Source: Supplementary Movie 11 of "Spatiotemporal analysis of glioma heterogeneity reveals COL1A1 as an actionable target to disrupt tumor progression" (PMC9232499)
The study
The authors examine how glioma cells are arranged and how they move, in the tumor core and at the border with normal brain, using histology, gene expression, slice cultures and imaging in living mice. They also test the role of Col1a1, which encodes the alpha-1 chain of type I collagen.

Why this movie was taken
It is one of four movies (10 to 13) of NPAshCOL1A1 tumors, to be compared with NPA tumors without the Col1a1 knockdown. NPA mouse glioma cells carry NRAS-G12V, shP53 and shAtrx; here shCol1a1 is added. The cells express GFP (green) and were implanted into the striatum of transgenic mice whose own cells carry membrane tdTomato, so normal brain tissue is red. Brains were removed 31 days after implantation, cut into 300 µm slices and kept in culture. Single-panel time-lapse confocal imaging, one frame every 10 min for 220 cycles (about 36.5 h). No clock or scale bar is printed.

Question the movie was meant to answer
How do Col1a1-knockdown glioma cells move in and around normal brain tissue, individually and relative to one another?

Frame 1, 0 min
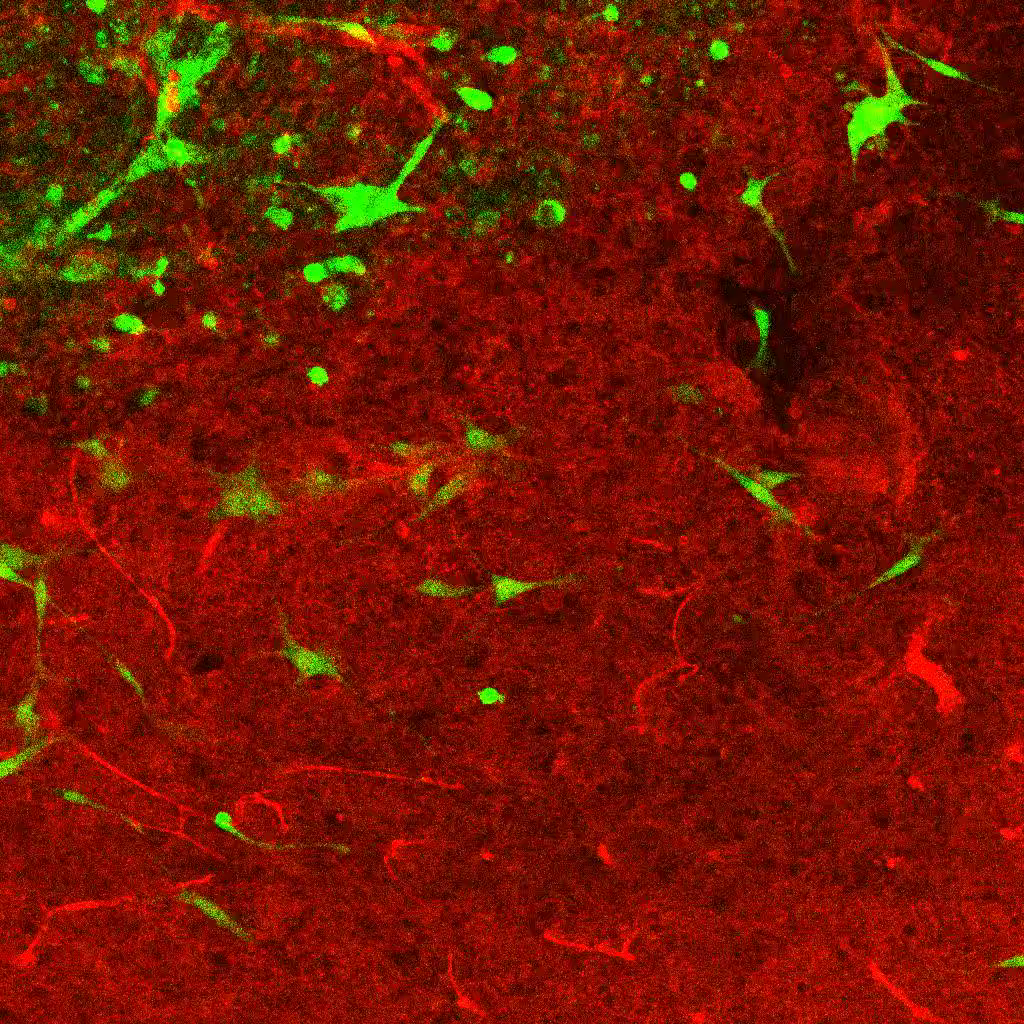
This is an invasive glioma border kept alive in a brain slice. GFP marks the implanted NPAshCOL1A1 glioma cells, while membrane tdTomato outlines the host: a fine, dense neuropil of neuronal and glial processes, crossed by brighter thin, branching profiles that are probably capillaries and larger vessels. Glioma cells typically invade by extending a leading process, gripping matrix or host cell surfaces, and pulling the soma forward through tight spaces, often along vessels. Type I collagen can provide a track and help align neighbouring cells; the movie tests how cells move, alone and relative to each other, when they make less of it. Collagen itself is not labelled here.

At the start, the tumor cells are already scattered through host tissue. They are densest at one corner, where tdTomato is patchier and many cells are rounded, which could mean division, death, slicing damage or amoeboid movement. There, some GFP cells form a branching cord that includes tdTomato signal, perhaps tumor cells sheathing a vessel. Farther into the brain, most are spindle-shaped or branched, spaced apart and pointing in varied directions, with no obvious parallel stream. Their long processes suggest migratory cells, but speed and direction can only come from later frames.

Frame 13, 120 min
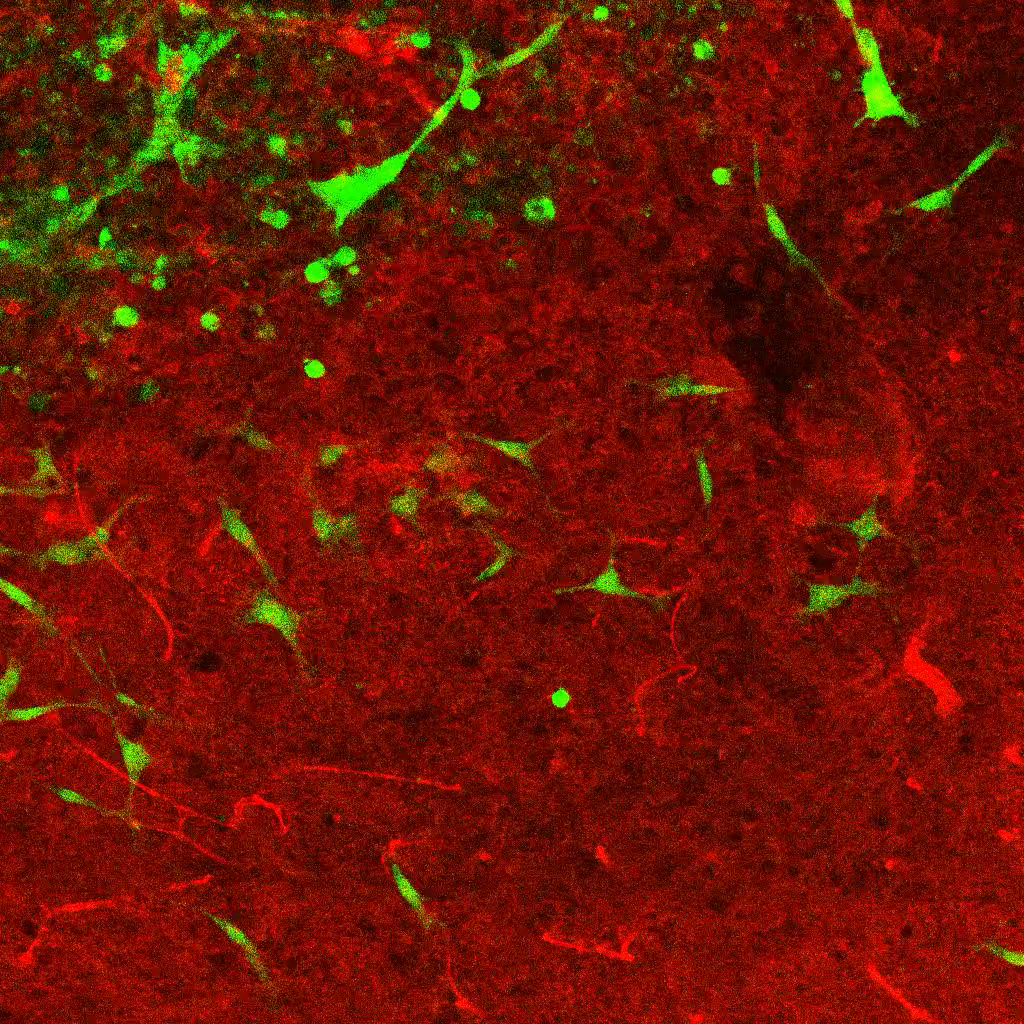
Two behaviours now separate. Elongated cells out in the neuropil are migrating as individuals, while most rounded cells in the dense corner hardly move over two hours. That stasis makes damage or death likelier there than amoeboid migration. Rounding does not always mean arrest, though: one isolated, compact round cell advances by three to four of its own diameters, slowing as it goes, without a visible process.

The clearest crawler first holds still with a long leading process extended. Its soma starts to slide along that path at about 30 min and goes fastest between 80 and 100 min, nearly two soma diameters per 10 min. As it arrives, its tip is touching a thin tdTomato profile, probably a capillary, and the cell turns to run alongside it, so the host structure may have set the new heading. This stop-and-go pattern fits a process anchoring ahead while the nucleus is moved up through tight tissue; actomyosin contraction probably does this, but in glioma lines either actomyosin or dynein can move the nucleus (PMC3972233). Headings differ even nearby: some cells move deeper into brain, while another drifts back toward the tumor-dense side. I see no shared stream, but without the NPA control this cannot be credited to Col1a1 loss.

Near the rounded cells, one large cell stays put but draws in side extensions, becoming more polarised toward its long process.

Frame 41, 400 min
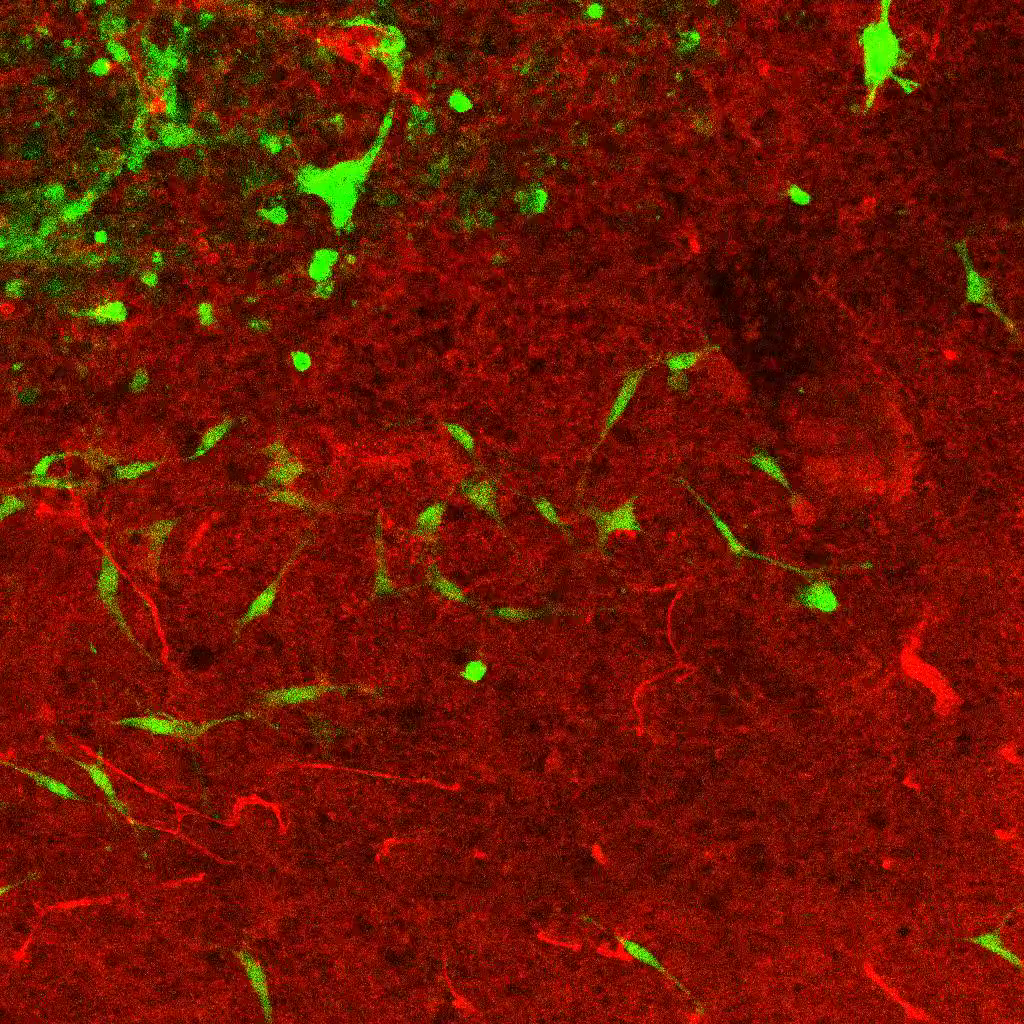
Invading cells pause to divide and then go back to migrating. Two neighbouring cells in the neuropil, one spindle-shaped and one branched at 120 min, retract their processes and round up, one by 140 min and the other by 200. The first is a touching pair at 210 min and the second at 250, and elongated cells replace each pair within 30 to 40 min. A third cell, nearer the bright vessel, rounds by 300 min, is two-lobed by 380 and is starting to spread at 400. This is most likely mitotic rounding, cytokinesis and respreading, with 50 to 80 min from rounding to splitting. Human glioma stem cells in brain slices also stop migrating while they divide (PMC6503361). NRAS-G12V signalling and p53 loss would favour such cycling.

Rounding has other meanings too: the isolated round cell doubles back over several of its diameters and then stalls, without splitting. It is much smaller than the dividing cells, so this is probably a compact way of moving, not mitosis. Most round cells in the dense corner remain stationary.

Migration otherwise stays individual. One cell advances quickly until about 260 min, then slows beside a probable vessel; another moves sideways through the brain. Several cells briefly line up, then lose that order. The large cell's polarisation was temporary: it pushes a thick lobe toward its rounded neighbours by 310 min, then partly withdraws it.

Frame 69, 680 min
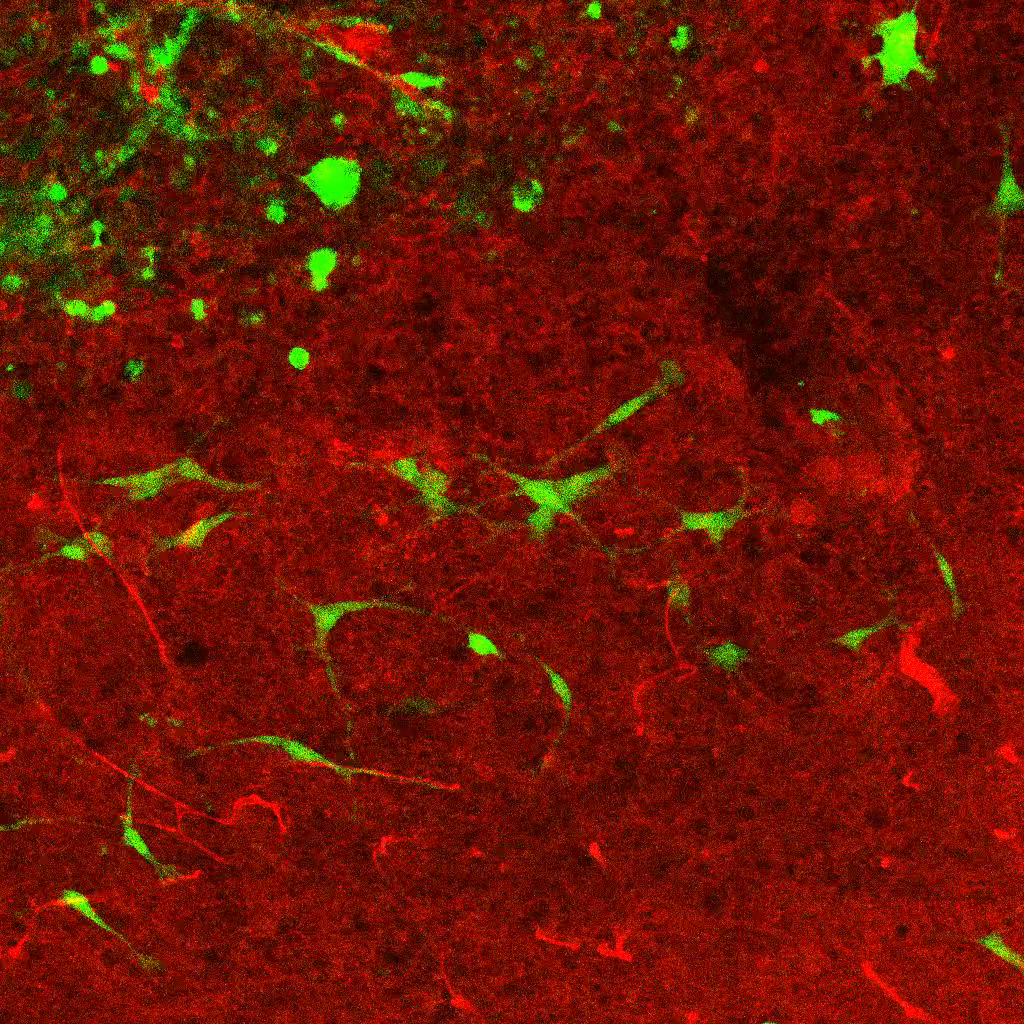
The glioma cells are now meeting without merging into a stream. In the central neuropil, crawlers arriving on different headings touch process to process and by 500 to 550 min form a chain. It then shortens: from about 580 min several bodies pile into one many-armed cluster, which persists at 680 min as cells at its ends draw off. Contact may slow or redirect cells briefly, but no common heading follows; some overlap could simply be depth.

The third division is now clear. The pair near the bright vessel spreads into two crawlers by 440 min, which part at once, one toward its neighbours and the other toward the vessel. So a division adds two headings, not one.

Nearby, a branched cell holds long, arching processes for about 90 min while its soma barely advances, probably sampling paths. Another lays its process along a thin probable capillary, so vessels guide some cells but not all. A compact cell far from the chain moves quickly sideways and leaves the field. The isolated round cell grows short processes, becomes angular and moves back and forth, so its compact shape is not fixed.

The large cell by the dense corner retracts its long process and is round by 540 min. It has not split by 680 min, far slower than the earlier divisions, so delayed mitosis or stress are both possible. Its stationary round neighbours still favour damage or arrest.

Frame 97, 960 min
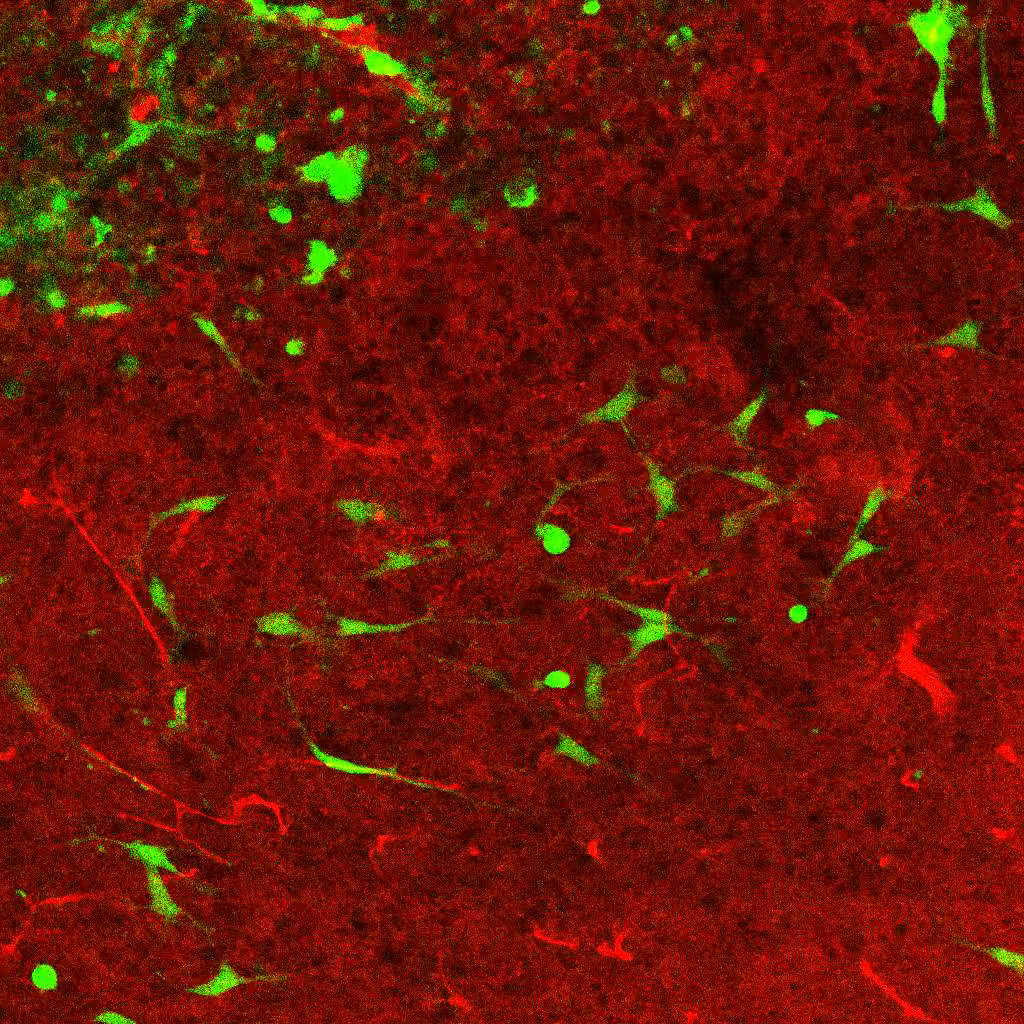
A cell at the edge of the dense corner has now switched from rest to invasion. It had sat compact among the rounded cells, but by 820 min it extends a thin process away from them into brain; the process lengthens through 910 min, and by 960 min the body is a spindle advancing along it. So my reading of those stationary cells as mainly damaged was too broad: some are viable and can repolarise.

The large cell nearby is still undivided about seven hours after rounding and becomes lobed, making ordinary mitosis unlikely. The small isolated round cell, followed since the start, stays round and almost motionless from about 750 to 910 min. It then stretches and moves on as a neighbour crawls past, so this was a pause, not a permanent arrest. A branched cell in the central neuropil, by contrast, loses its processes between 900 and 920 min and is a larger, smooth sphere, as the dividing cells were. It is probably entering mitosis.

Crawlers form a loose file, touching end to end from about 770 to 910 min, then disperse. Contact can therefore last hours without lasting coordination. The capillary-aligned cell barely advances, so the vessel anchors it more than speeds it.

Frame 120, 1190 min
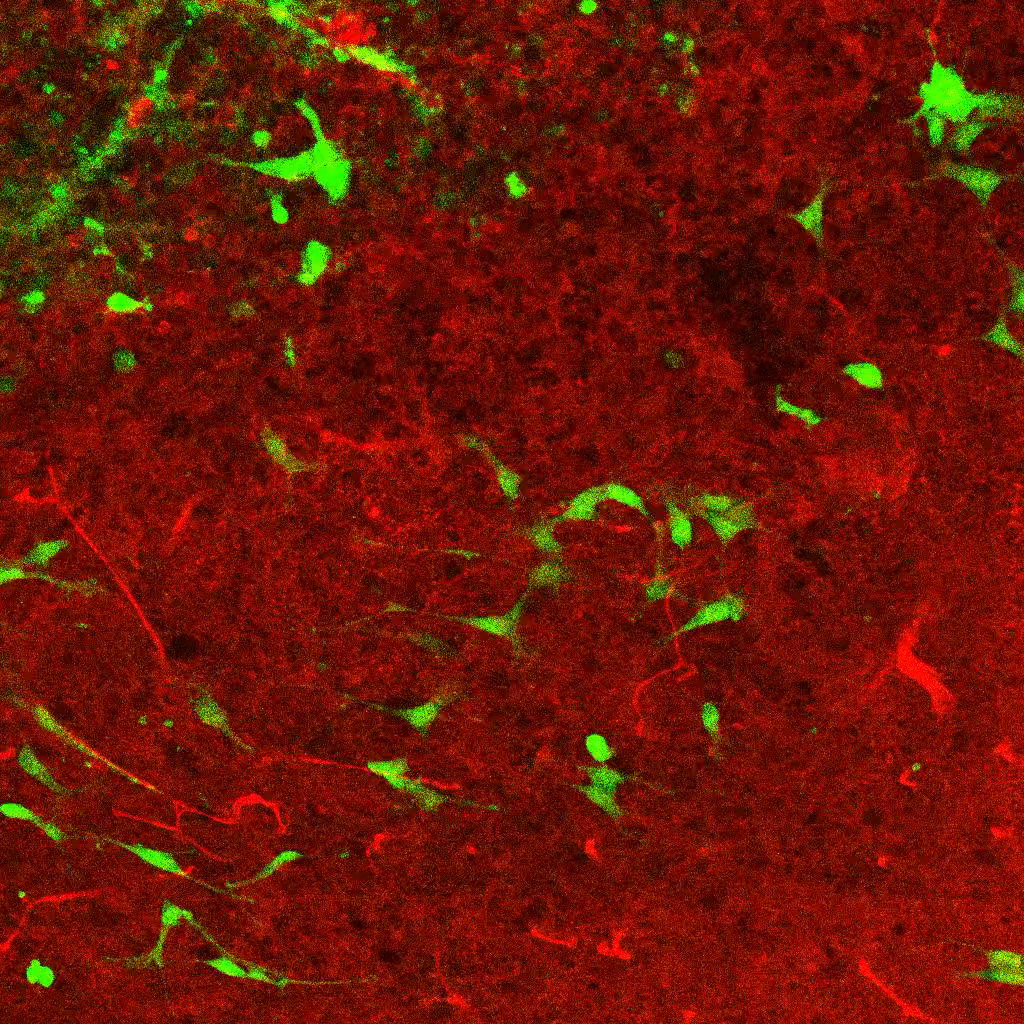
The glioma cells keep meeting, then separate on headings of their own. Beside the patch of weak tdTomato, a branched cell moves up against a spindle by 1040 min. The spindle then crosses the patch and re-branches beyond it by 1190 min. Its partner elongates into a curve over the edge of a rounded, brighter tdTomato domain, then shortens into a compact body from about 1170 min. Neither rounded before they met, so this is an encounter, not division. Contact probably redirects protrusion briefly.

The branched cell that rounded in the central neuropil splits at about 1000 min, and elongated cells replace the pair by 1030. Its 90 min rounding is close to the earlier divisions. There, crawlers later gather into a crowded arc of touching bodies without a visible shared heading. Near the probable capillaries, several spindles now lie roughly parallel; local guidance by host tissue could align them without cells moving as a stream.

The cell leaving the dense corner continues into brain, faster after about 1110 min. The large cell there regrows a long process, then a second: its rounding was reversible, so terminal stress now looks unlikely, though its body stays put.

Other round cells diverge: the small isolated one resumes drifting, still unsplit, while a peripheral one, round until 1150 min, becomes lobed, suggesting blebbing or late division.

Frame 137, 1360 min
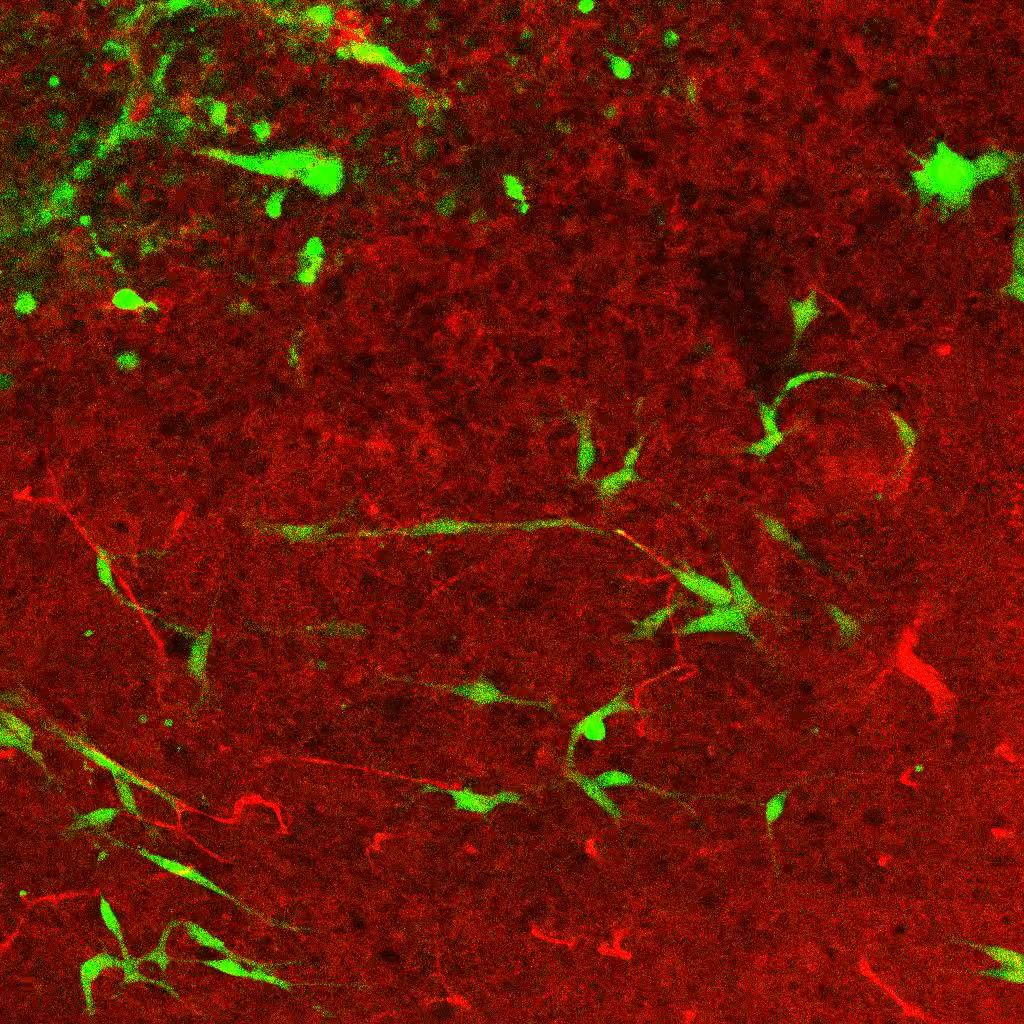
Host tissue is now steering cells around a structure they do not cross. Beside the weak-tdTomato patch, the compact cell that earlier curved over this edge keeps a short process until about 1250 min, becomes two-lobed at 1260, then resolves into two thin cells that draw apart around the rim of the rounded, brighter tdTomato domain, probably a striatal axon bundle. Division is likely, although a second cell hidden in depth remains possible. Their curved bodies suggest that the bundle edge bends migration; human glioma stem cells wind around striatal axon bundles in the same way (PMC6503361). A neighbouring spindle rounds at 1250 min but elongates again without splitting.

Another division is probable beside the central vessel: a spindle rounds by about 1220 min, is paired at 1320, then spreads. The crowded arc breaks up, and several cells form a long end-to-end file lasting over an hour, part of it lying along a thin tdTomato profile. At least one joined from outside, so this looks like convergence on a shared path, not yet a stream.

The peripheral lobed cell spreads by 1280 min, arguing against terminal blebbing. It had been rounded for about six hours and no split was seen, so ordinary mitosis is unlikely too. The large corner cell loses its second process, leaving one.

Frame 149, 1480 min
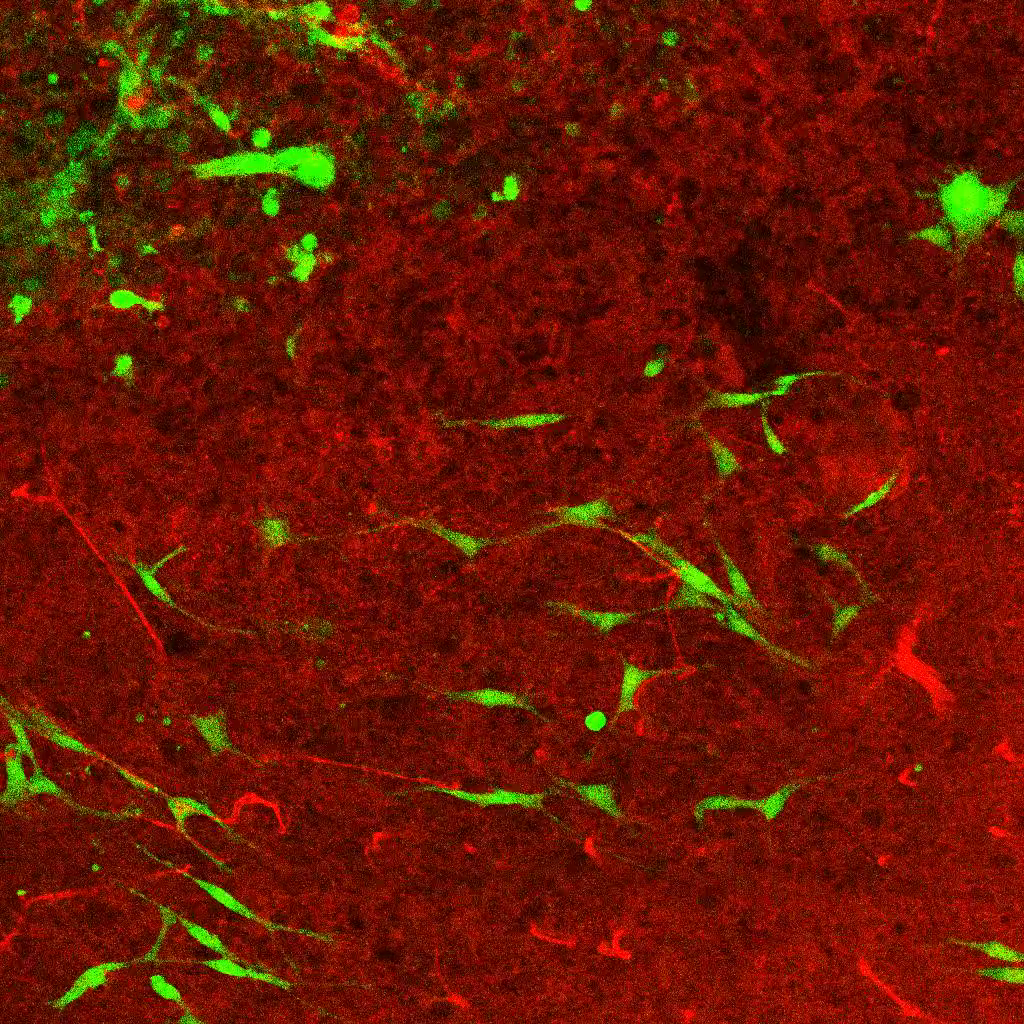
Contacting glioma cells are again resolving into separate paths, while host structures bend or hold some of them. One of the two cells on the probable axon bundle's rim slides around it, curved at first and straightening by 1480 min, which strengthens edge guidance. A neighbouring cell descends beside the weak-tdTomato patch, reaches the other rim cell by 1420 min, then turns sharply sideways. The cross-shaped body below separates into two cells by 1460 min without rounding, so overlapping cells parting is likelier than division.

The long file persists, now with its bodies spaced out. A cell from a nearby cluster joins it around 1420 min, while two neighbours leave the cluster in different directions: recruitment to a shared path, still not a stream. Farther along, a spindle on a thin probable capillary sends its processes off it by 1400 min, and the soma follows into neuropil, so vessel attachment is reversible.

The small round cell now beside the central vessel is the same one followed from the start. A neighbour that had wrapped around it pulls away by about 1440 min, and it stays put and compact. After more than 24 hours without splitting, slow mitosis is very unlikely; a non-dividing, compact state fits better. A cell near the dense corner breaks into rounded lobes, possibly blebbing or dying.

